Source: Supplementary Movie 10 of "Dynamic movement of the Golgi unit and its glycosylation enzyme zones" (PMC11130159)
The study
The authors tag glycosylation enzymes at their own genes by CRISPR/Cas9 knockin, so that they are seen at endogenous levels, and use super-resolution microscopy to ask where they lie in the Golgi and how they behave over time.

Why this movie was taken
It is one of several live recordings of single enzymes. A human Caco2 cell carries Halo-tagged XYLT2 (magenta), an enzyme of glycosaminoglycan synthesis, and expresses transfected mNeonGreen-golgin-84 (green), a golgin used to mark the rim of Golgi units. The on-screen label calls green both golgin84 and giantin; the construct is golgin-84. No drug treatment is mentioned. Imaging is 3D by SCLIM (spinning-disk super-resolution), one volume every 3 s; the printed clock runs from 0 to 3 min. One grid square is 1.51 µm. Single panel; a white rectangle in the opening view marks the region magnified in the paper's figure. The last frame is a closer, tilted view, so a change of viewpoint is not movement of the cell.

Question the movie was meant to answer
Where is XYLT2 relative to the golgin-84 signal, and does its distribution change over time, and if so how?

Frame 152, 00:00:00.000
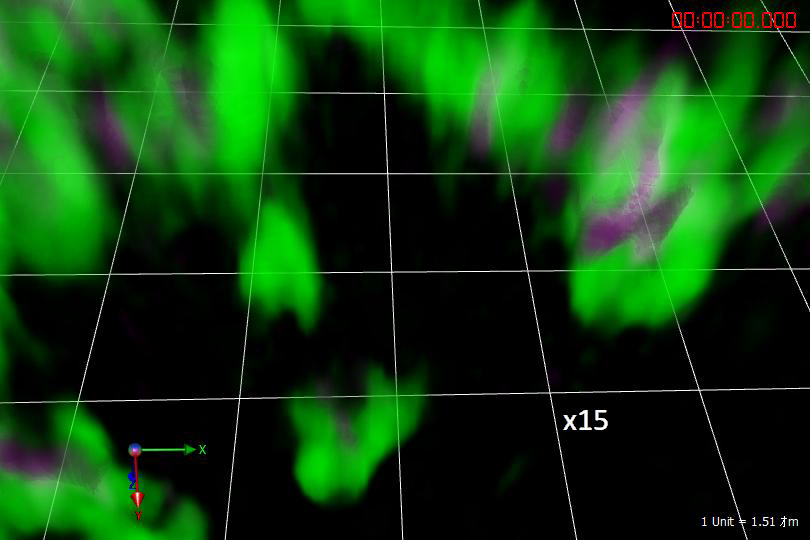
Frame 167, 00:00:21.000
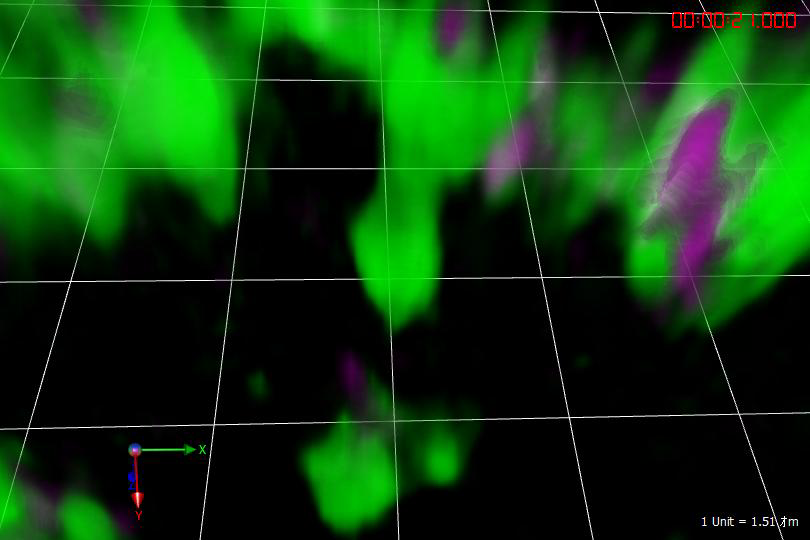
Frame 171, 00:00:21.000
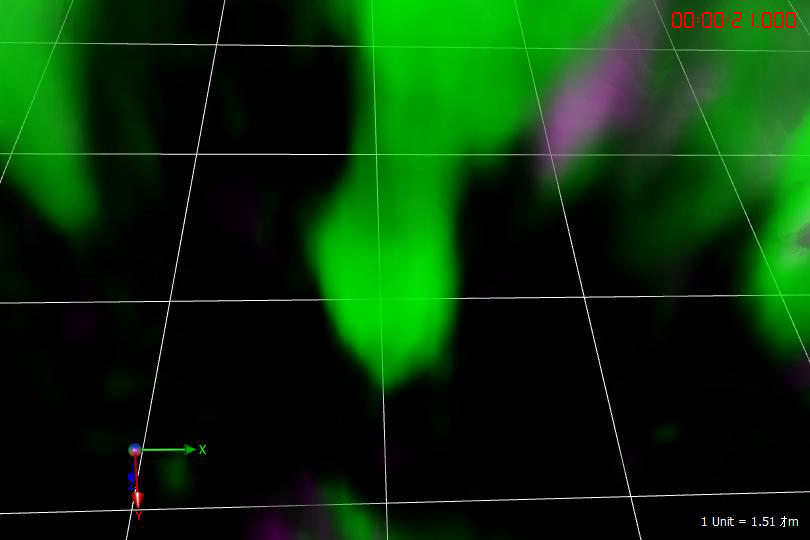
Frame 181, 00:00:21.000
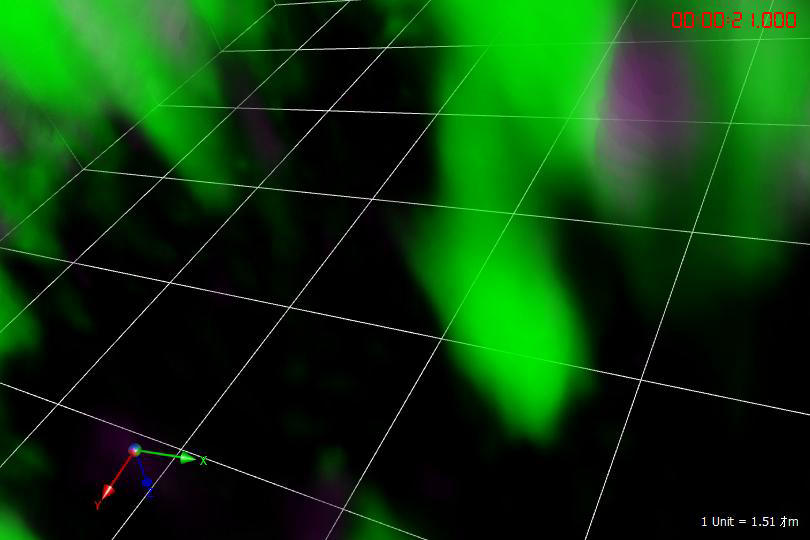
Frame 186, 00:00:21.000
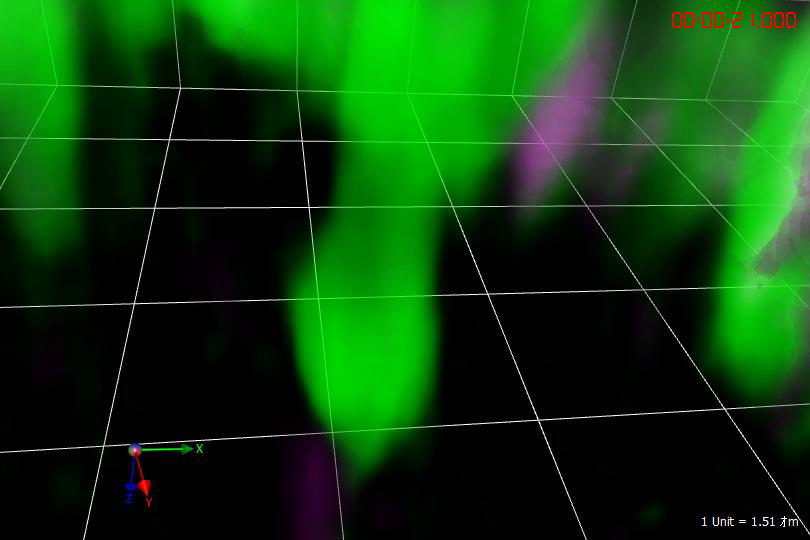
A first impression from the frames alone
A Golgi unit changes partners three times in under a minute, with reversible contacts before an apparent merger. Seen: the unit hangs by weak links from one arm (0-15 s), is midway across the gap at 18 s, is joined to the other arm by a broad neck at 21 s, and is free at 24 s. It touches a lower body at 27-30 s, shows a gap at 33-36 s, rejoins at 39 s, loses its waist by about 1:12, and shares one notched ring with that body at 1:42. Inference: units may sample neighbours through tethers before some contacts mature, rather than each contact meaning fusion. The background describes enzyme and rim markers, not a trial-contact sequence. Caveats: golgin-84 is a transfected tether and could promote contacts, and axial blur can mimic a neck.

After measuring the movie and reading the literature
Golgi piece switches neighbours, then apparently merges
In one recorded event, a small piece of the Golgi leaves one neighbour, briefly joins a second, then touches, leaves and rejoins a third before apparently merging with it, and the authors already mark this same sequence on their movie with coloured arrowheads.

The Golgi of this Caco2 cell is a ribbon of small units outlined by golgin-84. One unit lies in a gap between two arms of the ribbon, above a separate notched body. The reader said it hangs from one arm, joins the other, comes free, then touches, leaves and rejoins the lower body before merging. This is one event in one cell, and no raw volumes, luminal marker or contact statistics were available, so membrane fusion and any sampling rule are untested.

The sequence is there. I measured the weakest point between the unit and each neighbour. The left link is 66-132 for 15 s and gone by 21 s. The right link is 32 at 18 s, 156 at 21 s and 0 at 24 s. The lower link is 96 and 120 at 27-30 s, 10 and 6 at 33-36 s, and 110-178 from 39 to 60 s. At a low threshold the two stay one object in 22 of 22 frames to 1:42. Drift is too small to explain this.

Some measurements count against a simple reading. Lobes within the lower body link at 38-138. The gaps lie below all eight control values, but the early left link and the first lower contact lie within the range, and the control is lowest at 33 s, one of the two gap frames. The 21 s neck is present in all 16 frames of the camera move, but many angles are alike and it falls to 130 when tilted. A partial split recurs at 1:03, and the area check is weak. There are two changes of neighbour, not three, and at 18 s the unit is weakly linked to both arms.

Two of five other movies opened show reversible attachment, at events the authors marked: Movie 9 and Movie 8, where golgin-84 is tagged at its own gene. Movie 5 shows a partition that comes and goes. I saw the three-neighbour sequence only here.

The finding is the authors' own. Their description of Movie 10 says arrowheads mark detachment and attachment, followed by fusion, and these switch colour at the listed times. The text calls such events frequent. Fig. 6b shows this cell but not this event. A review describes stacks that tether and fuse laterally through stable or transient tubular connections.

What is left is the reading that units sample neighbours before committing. One sequence cannot separate that from chance encounters. The event is real, the reading only partly supported, and nothing beyond the numbers is new.

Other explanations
1. Rendering or axial overlap makes false necks or gaps. For: lobes within one body flicker from 38 to 138; the 33 s gap coincides with the lowest control; the 21 s neck drops to 130 when tilted. Against: gaps of 0-10 at 24 and 36 s are far below the control, and the 21 s neck is present in 16 of 16 frames of the camera move, which cannot remove axial blur. About 15% for the main sequence. The early left link cannot be resolved.
2. The object at 24 s is not the one at 21 s. For: 3 s gaps, fast movement. Against: similar size and position, no other candidate seen. About 5%.
3. Contacts promoted by transfected golgin-84. For: golgin tethers can hold membranes together. Against: knock-in Movie 8 shows the same event types; the paper says golgin-84- and giantin-transfected cells have similar rates (Supplementary Table 1, not available to me), which compares two transfections and is not a knock-in rate. About 10% as sole cause; about 25% that it alters frequency.
4. A sampling rule, contacts as trials before commitment. One sequence cannot separate it from chance encounters of a moving body. About 10%.

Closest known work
Opened: PMC11130159 (source): the same event, frames and labels. Left over are only link-strength numbers and the unproven trial-contact reading.
Opened by passages: PMC6713163 (review): stacks are thought to tether and fuse laterally, forming stable or transient tubular connections. Same idea of reversible links; no live neighbour-switching sequence in the passages read.
Not opened, search results only: PMC6732663 and PMC3605407 (giantin knockdown and links between stacks); PMC3397496 (kiss-and-run intra-Golgi transport, about cargo); PMC3359327 (mitochondrial fusion-fission pairs). Leads, not tests.

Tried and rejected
Drift or a stage jump: rejected, ribbon shift at most 16 px per step. Repeated or spliced frames: only holds and the camera move. Display noise as the source of all gaps: rejected for 24 and 36 s, less surely for 33 s, when the control also dipped. Unit leaving the view instead of joining: disfavoured by area, but the check is weak. The early link to the left arm as a true separation: not supported, since 66-132 is within the range seen inside one body, although the authors mark it as detachment. Not measured: right-arm link at 0-9 s, lower link after 60 s, and links in any other movie.

